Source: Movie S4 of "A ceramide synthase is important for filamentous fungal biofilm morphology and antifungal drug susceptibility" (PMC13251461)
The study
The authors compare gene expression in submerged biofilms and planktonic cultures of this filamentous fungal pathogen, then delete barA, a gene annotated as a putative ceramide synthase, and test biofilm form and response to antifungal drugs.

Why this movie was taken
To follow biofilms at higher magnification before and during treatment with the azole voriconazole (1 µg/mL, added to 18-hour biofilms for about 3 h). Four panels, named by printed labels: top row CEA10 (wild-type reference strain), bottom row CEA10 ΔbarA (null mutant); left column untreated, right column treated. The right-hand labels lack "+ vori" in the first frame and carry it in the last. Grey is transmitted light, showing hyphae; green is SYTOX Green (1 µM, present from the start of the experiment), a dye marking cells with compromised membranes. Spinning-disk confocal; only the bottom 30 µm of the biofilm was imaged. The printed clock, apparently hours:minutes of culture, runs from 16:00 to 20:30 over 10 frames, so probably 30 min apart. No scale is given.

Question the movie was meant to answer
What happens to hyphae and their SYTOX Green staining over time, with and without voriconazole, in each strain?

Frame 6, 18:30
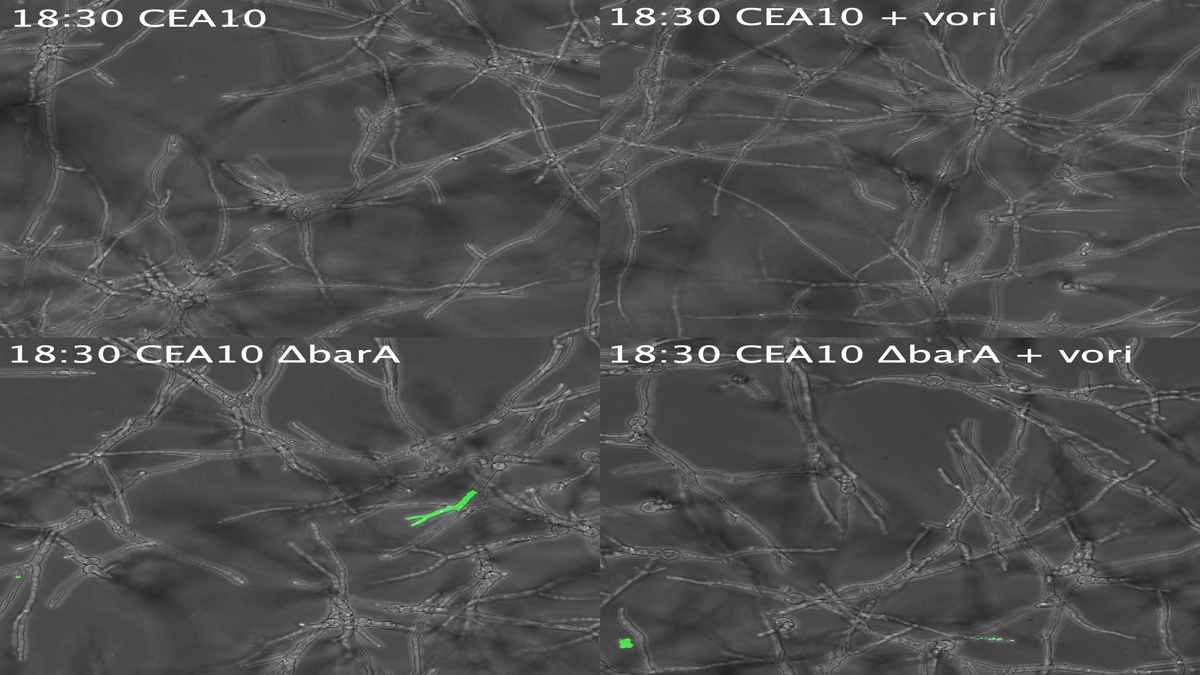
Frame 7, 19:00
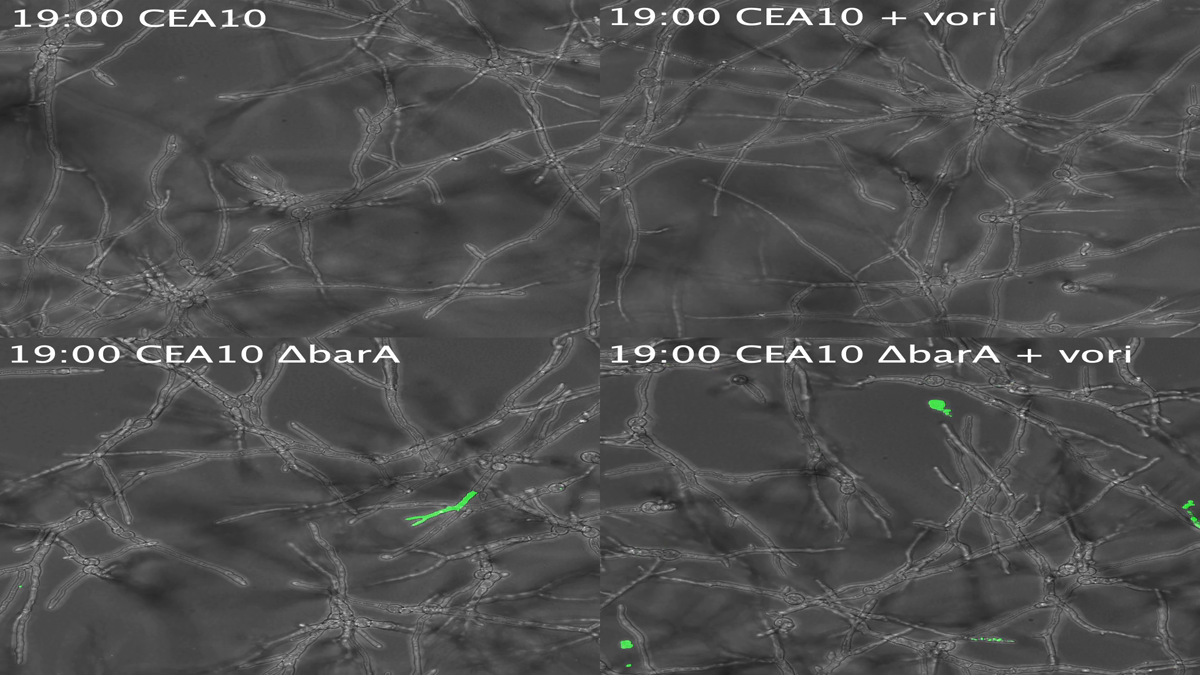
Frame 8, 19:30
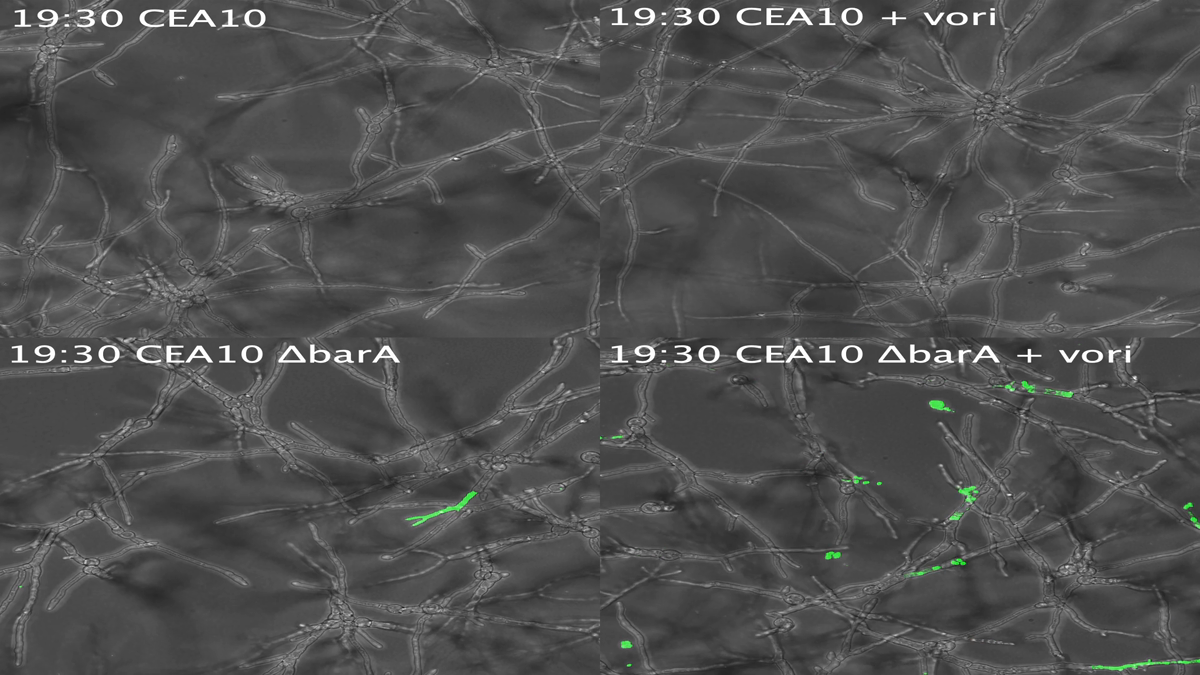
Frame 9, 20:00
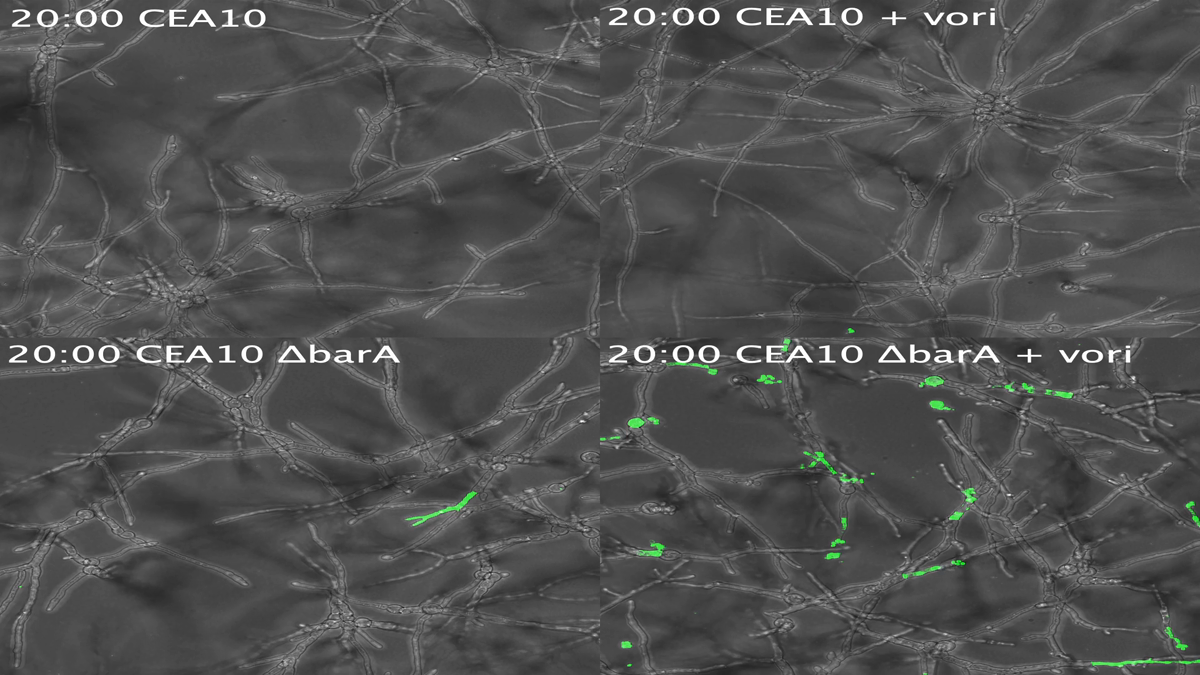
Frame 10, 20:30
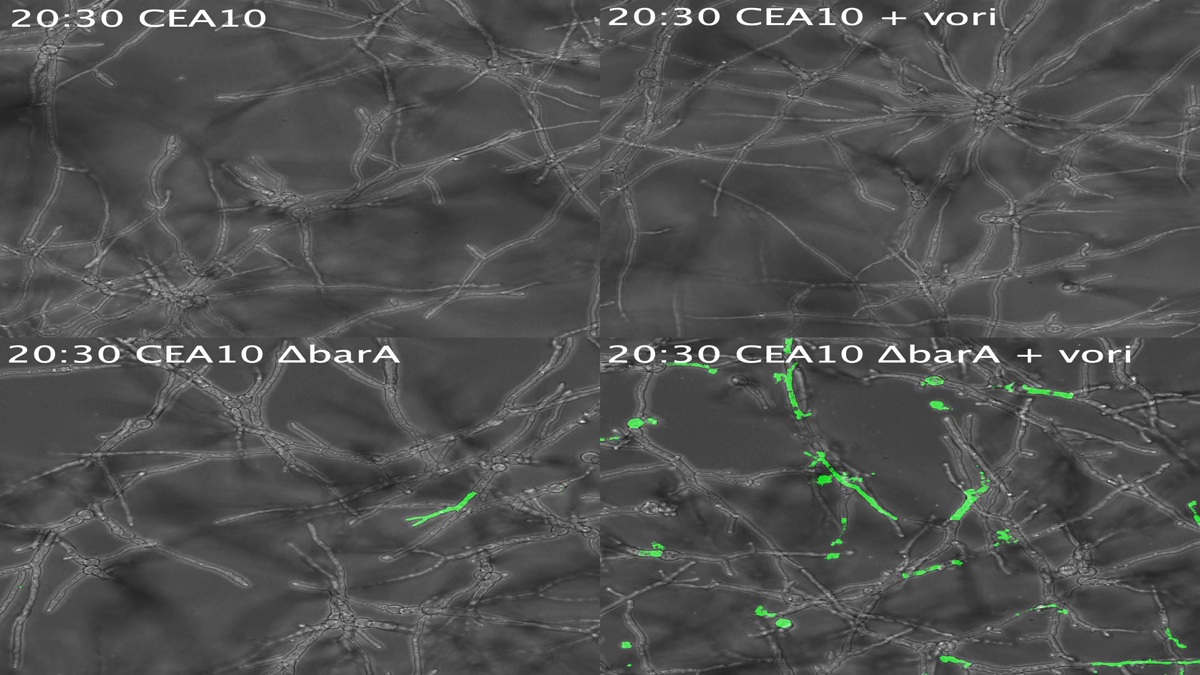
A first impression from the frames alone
Extensive membrane failure only where barA loss and voriconazole coincide. The frames show SYTOX signal at two sites by 18:30, across much of the treated mutant field by 19:30, and in long hyphal runs by 20:30. Treated wild type stays essentially unstained and untreated ΔbarA keeps one old dead fork. Known: voriconazole blocks Cyp51, so ergosterol falls and eburicol builds up. Inference: altered sphingolipids remove a tolerance that the wild type has, turning growth inhibition into rapid killing. This is the main result, but it rests on one field per condition.

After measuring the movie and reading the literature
Voriconazole bursts hyphae lacking the barA gene
In both filmed strains, many fungal threads burst and take up a death dye within about two to three hours only where the barA gene is missing and voriconazole is present, which is the result the source paper itself reports.

The movie asks whether losing barA, which encodes a ceramide synthase, changes how Aspergillus biofilm hyphae meet voriconazole. Some tests cannot be run on it: there is no vehicle arm, complemented strain or replicate field.

Progressive staining occurs in 2 of 2 treated mutant fields and 0 of 6 other fields across the two strains. In CEA10 ΔbarA plus drug nothing is stained until the 18:00 frame; two sites appear at 18:30, and stained area climbs from 159 to 4856 pixels by 20:30, reaching 32 of 60 tiles. Treated wild type has one transient border speck. The untreated mutant has one fork that fades; it outweighs the treated mutant's stain at 18:30, so the contrast is clear only from 19:30. That fork is not old: it appears at 17:00, when all panels jump together, presumably from handling at drug addition.

Stained clumps sit beside hyphae and compartments then fill, as expected of bursting with escape of contents. Most hyphae remain unstained, so 'extensive' means widespread, not complete. AF293 repeats the pattern later and more weakly (1111 pixels, from 19:30).

The paper reports this: onset about 2 h after drug, lysis with release of cytoplasm, little staining in wild type, last frames in Fig 6F. It also supplies replicated XTT and adenylate kinase assays, and reconstituted strains that regain tolerance. The genotype-by-drug claim is solid for 18-hour biofilms of these strains; it weakens at 24 hours, and MICs do not change. The glucosylceramide-ergosterol mechanism is the authors' hypothesis; eburicol is untested. Wild type elsewhere survives at least 2.5-3 h of voriconazole and then dies, partly by similar expulsion, so the mutant may simply die sooner.

One clause needs correction. The movies do not show growth inhibition turned into killing: treated wild-type fields were nearly static before drug, and untreated fields plateau. The treated CEA10 mutant keeps growing, with 17.7% new hyphal texture from 17:00 to 20:30 against 0.9-2.6% in its other panels. AF293 gives 13.3% against 2.0-6.1%, but subtracting lost texture leaves 5.9% against 4.0% for its untreated mutant, so the repeat is weak. The CEA10 field also began least dense and fastest growing, and bursting is not nearer new growth than chance. I found no mention of this growth in the passages read. It is a lead for replicate tip tracking, not a claim.

Overall: a real, correctly seen, already published main result.

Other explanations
1. Handling or medium disturbance alone: <5%. All panels jump between 16:30 and 17:00 but only treated mutants go on to lyse, 1.5 h or more later. It may explain the control fork (inferred).
2. General fragility of ΔbarA without drug: <5% as sole cause. For: one fork in CEA10, which exceeds the treated mutant until 18:30. Against: it does not spread, and untreated mutant is low in Fig 6E.
3. Vehicle effect on the mutant: about 5%. No vehicle-only arm seen in the passages read; treated wild type and reconstituted strains tolerate the same addition, but that does not test vehicle on ΔbarA.
4. Acceleration of ordinary azole death, not a new fungicidal mode: about 50%, compatible with the main explanation. Wild type in another medium survives at least 2.5-3 h then dies, in part by cytoplasm expulsion. Onset here is about 1.5-2 h (CEA10) but 2.5-3 h (AF293), the latter within the wild-type range reported there; the movie stops too early to see wild-type death.
5. Field choice, density or growth state: about 25% as contributor to size. The CEA10 treated mutant field began least dense and was already growing fastest before drug (3.59% vs 0.88-2.87% new texture). Population assays argue against it as the cause.

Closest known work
PMC13251461 (opened): same movie, finding and interpretation. Nothing is left as new in the finding itself.
PMC6078979 (opened), nearest outside paper: wild-type A. fumigatus under voriconazole shows growth repression within 1 h, survival for at least 2.5-3 h, then death of compartments including expulsive cytoplasm release; septa prolong survival. Same kind of lysis; differs in wild type, Sabouraud, young hyphae, no sphingolipid mutant. Left beyond it: only the unreplicated continued growth of treated ΔbarA.
PMC11282106 (opened by keyword): eburicol drives azole killing; keywords sphingolipid and ceramide returned no passage on them.
PMC3084840 (opened by keyword): Fusarium Bar1 loss abolishes glucosylceramide and, per abstract, the sterol-rich tip domain; no azole passage returned.
PMC4628231 (opened by keyword): myriocin on A. fumigatus biofilm; combination with antifungals left to future work.
PMC9815617 (not opened, abstract only): myriocin enhances fluconazole activity via efflux pump Cdr1; different mechanism.

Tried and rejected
Handling or drift artefact as cause of the staining: rejected. Treated wild-type staining at 20:00: one 30-px transient border speck. Bursting at newly grown sites: no enrichment, CEA10 22 clusters, AF293 6 clusters. Voriconazole visibly arresting wild type here: not testable, because treated wild-type fields were slow before drug (0.88% and 0.74% new texture, 16:00-16:30) and untreated fields plateau by about 18:00. Firm repeat of continued growth in AF293: weakened after subtracting lost texture. Movies S1-S2 as controls: no dye or drug.

